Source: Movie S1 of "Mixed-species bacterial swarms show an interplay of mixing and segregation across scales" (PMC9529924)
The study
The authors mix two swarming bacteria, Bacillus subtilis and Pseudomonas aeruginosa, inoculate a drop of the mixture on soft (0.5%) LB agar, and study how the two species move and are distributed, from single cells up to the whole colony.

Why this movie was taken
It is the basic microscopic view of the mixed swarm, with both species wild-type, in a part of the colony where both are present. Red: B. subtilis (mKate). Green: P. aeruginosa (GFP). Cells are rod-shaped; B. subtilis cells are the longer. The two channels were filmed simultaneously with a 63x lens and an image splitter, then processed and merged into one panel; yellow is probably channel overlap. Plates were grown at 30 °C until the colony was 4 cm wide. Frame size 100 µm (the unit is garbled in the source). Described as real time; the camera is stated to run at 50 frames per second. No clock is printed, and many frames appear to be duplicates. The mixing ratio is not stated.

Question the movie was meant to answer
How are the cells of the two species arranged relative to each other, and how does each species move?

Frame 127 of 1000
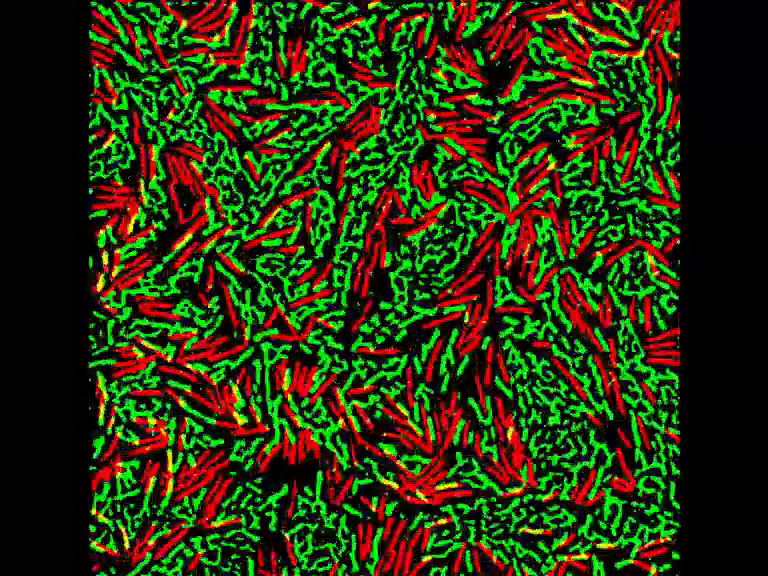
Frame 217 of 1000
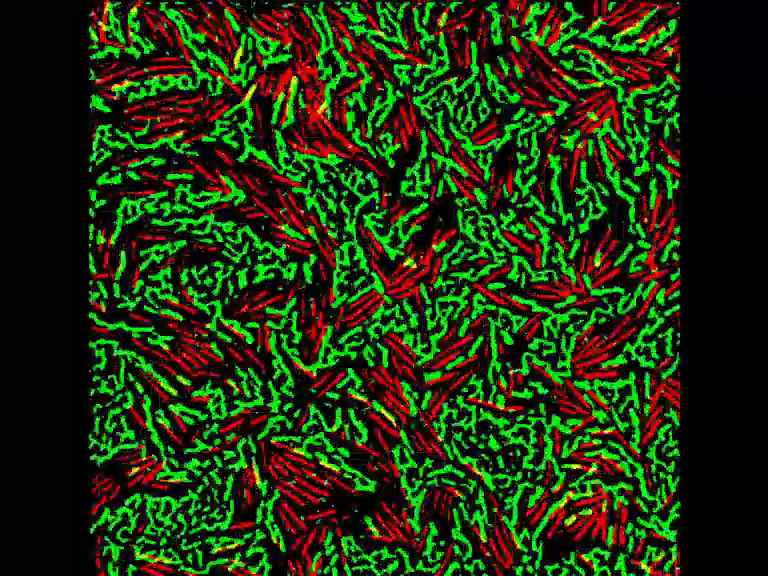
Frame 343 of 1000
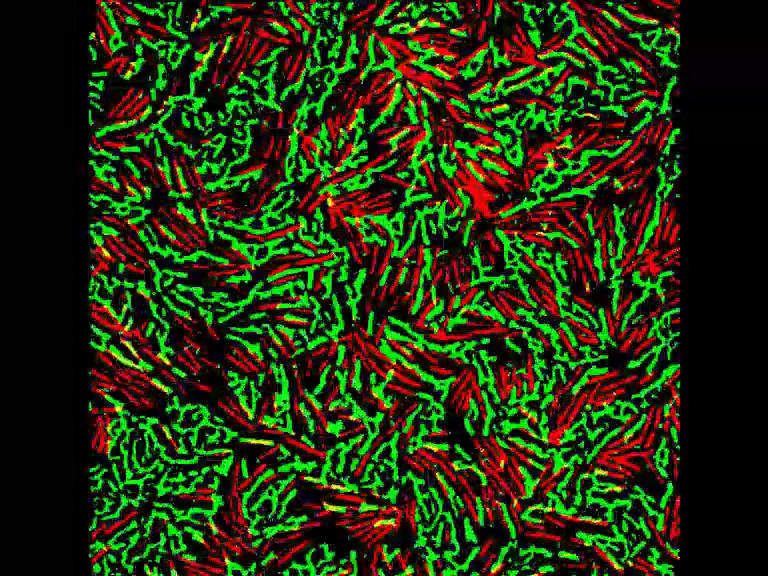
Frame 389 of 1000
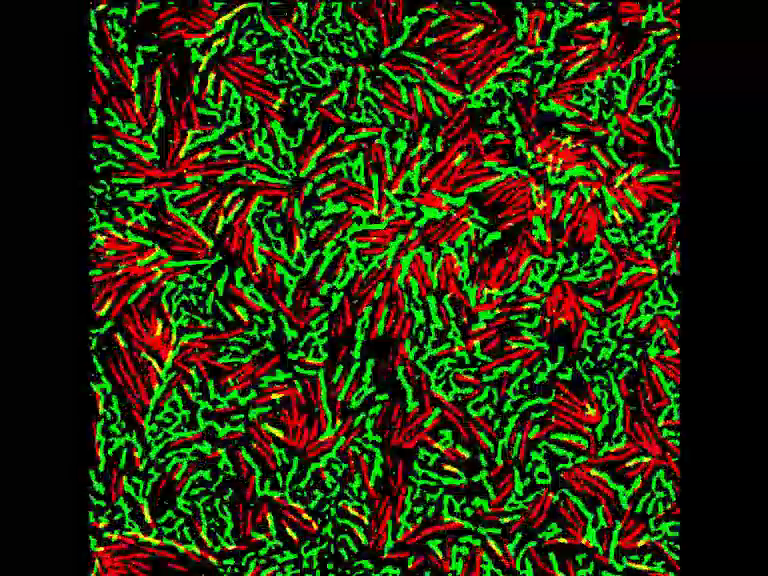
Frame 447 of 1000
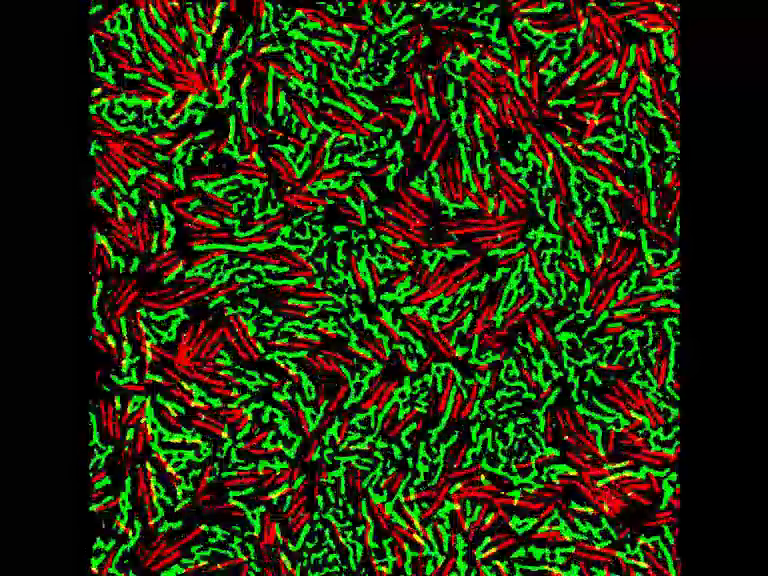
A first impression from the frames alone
B. subtilis fans or compact foci may return to one site more than the three times noted. Seen: besides the three long-lived fans (about frames 131-220, 429-531 and 742-795), the sampled close-ups show a dense B. subtilis focus almost exactly there at frame 314, and splayed B. subtilis rods a few micrometres away at 856 and 884. Other dense foci in the swarm are mostly remodelled within 0.2-0.4 s. Inference: a fixed feature of the agar or film (pit, bump, thin film or stuck cell) may repeatedly capture long rods, in effect pinning a +1-like defect in an otherwise turbulent swarm. P. aeruginosa form no comparable stationary structure there. The 314 and 856-884 structures could be passing foci, because the sheets are sparsely sampled. The background does not mention pinning.

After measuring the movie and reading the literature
Bacillus fans keep reforming on one spot
In one movie of a fast mixed bacterial swarm, a patch a few micrometres wide stays slow for both species, and Bacillus rods gathered there seven times in a hand-like fan that held few Pseudomonas cells; what makes the patch slow is unknown.

Two limits come first. There is one movie, so nothing can be repeated on another plate, and nothing in it images the agar, the liquid film or EPS, so the cause of what follows is untested.

Most of this swarm remodels within a few frames; one patch in the lower left does not. B. subtilis has its slowest point of the field there, 1.14 px per step against a median of 4.48, and the patch is among the slowest in 8 of 8 time windows. A splay detector run over the whole field fires most often there, 12.4% of frames against 1.8% for the 99th percentile. Seven clear fans are counted, near frames 7-39, 85-215, 257-267, 385-399, 439-507, 743-791 and 857-887, so the reader's suspicion of extra returns is right. The 857-887 fan is genuine with its apex 3-4 um away. The 314 structure is slow, but its splay is not beyond chance.

Fan and arrest are not the same thing. Five of seven long arrest runs overlap a fan and two do not; two of seven fans lack a long arrest. Within a fan the image correlation decays to about zero by 45 kept frames, and flocks cross it. What lasts is the place. Even so, late in the movie B. subtilis leaves the first apex point and P. aeruginosa occupies it part of the time.

Both species slow at the same places: their speed maps correlate 0.73, far above shifted maps, and all 11 spots chosen from first-half red speed are below the median in second-half green speed. This favours a fixed feature of agar or film, or dark debris, over a B. subtilis-only cause. A stuck or sticky cell is the main rival: one weaker spot coincides with a held rod, and a red-rich pixel patch lasts at the main site.

The claim about P. aeruginosa needs correcting. It forms no fan and is scarce at the main site (0.12 against 0.31), but it is slowed there too. Its scarcity holds at only 3 of 11 slow spots. Capture of long rods was not tested, and a partial fan on a patch several micrometres wide is only loosely a pinned +1 defect.

I found no mention in the paper's text or in Figs 1 and S4; Figs 2-5 and S1-S3 were checked by caption only. The slow spots do not explain its segregation result. The nearest opened paper, PMC9200279, already describes stationary aggregates of trapped swarm cells with exchange. What is left as new is the fan shape, the return to one patch, and a second species slowed there.

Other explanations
1. Immotile or sticky (for example EPS-producing) B. subtilis as seed, as in PMC9200279. For: same group and matching protocol; red-rich patch at (369,198); held single rods at several weaker spots. Against: both species slow at shared places; the one clear all-movie stuck cell has only a weak effect (n = 1). EPS was not imaged. About 28%.

2. Passing foci or chance. Against: whole-field speed and splay-frequency tests, which do not choose the site, single it out. About 2% for the site; still open for 301-325 alone.

3. Optics, processing or bleed-through artefact. Against: temporal mean subtracted, rods enter and leave, masked-green test, no repeated kept frames. About 3%.

4. Intrinsic +1 defect dynamics without a fixed feature. Against: slow with no fan present, same patch throughout. About 2%.

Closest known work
NEAREST, opened: PMC9200279. Single-species B. subtilis swarms, same group and protocol: stationary aggregates of trapped swarm cells coexist with free swarming, cells enter and leave, immotile EPS-secreting cells act as traps. Left as new here: a fan-shaped (radial) arrangement, repeated return to one patch, and slowing of a second species at the same place. The passages I read mention none of these, but I did not see its figures or movies.

PMC7963483 (opened): B. subtilis rafts collide and jam transiently; multilayer islands. Islands are dynamic, not pinned.

PMC10783106 (opened): agar roughness and topography govern B. subtilis colony expansion. Colony scale; no pinned fan in the passages read.

PMC8963879 (abstract only): radial order in inward colony growth, not swarming.

Searches returned no pinned swarm fan; only open PMC titles and abstracts are covered.

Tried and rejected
Slow spots as the cause of species segregation: rejected. Visible stuck cells as a sufficient cause: not supported, but based on one clear red cell and 33 green spots whose identity as cells was not verified; green speed at those spots is slightly low (3.18 against 3.50). Weaker spots as further fans: corrected pictures of six show mainly single held rods, not large fans. P. aeruginosa splay at the 11 spots is also slightly above controls (p 0.007), so splay there is not strictly a B. subtilis trait. Failed or unused: first masked-green control, offset satellite pictures. Frame interval was not established, so speeds are px per kept step (40 ms would give about 19 um/s for red) and no residence times in seconds are claimed. Windows in a check were chosen at the site, so those ranks are descriptive; the unbiased test is the whole-field one in a check. The 0.5 percentiles in a check include the site's own points.

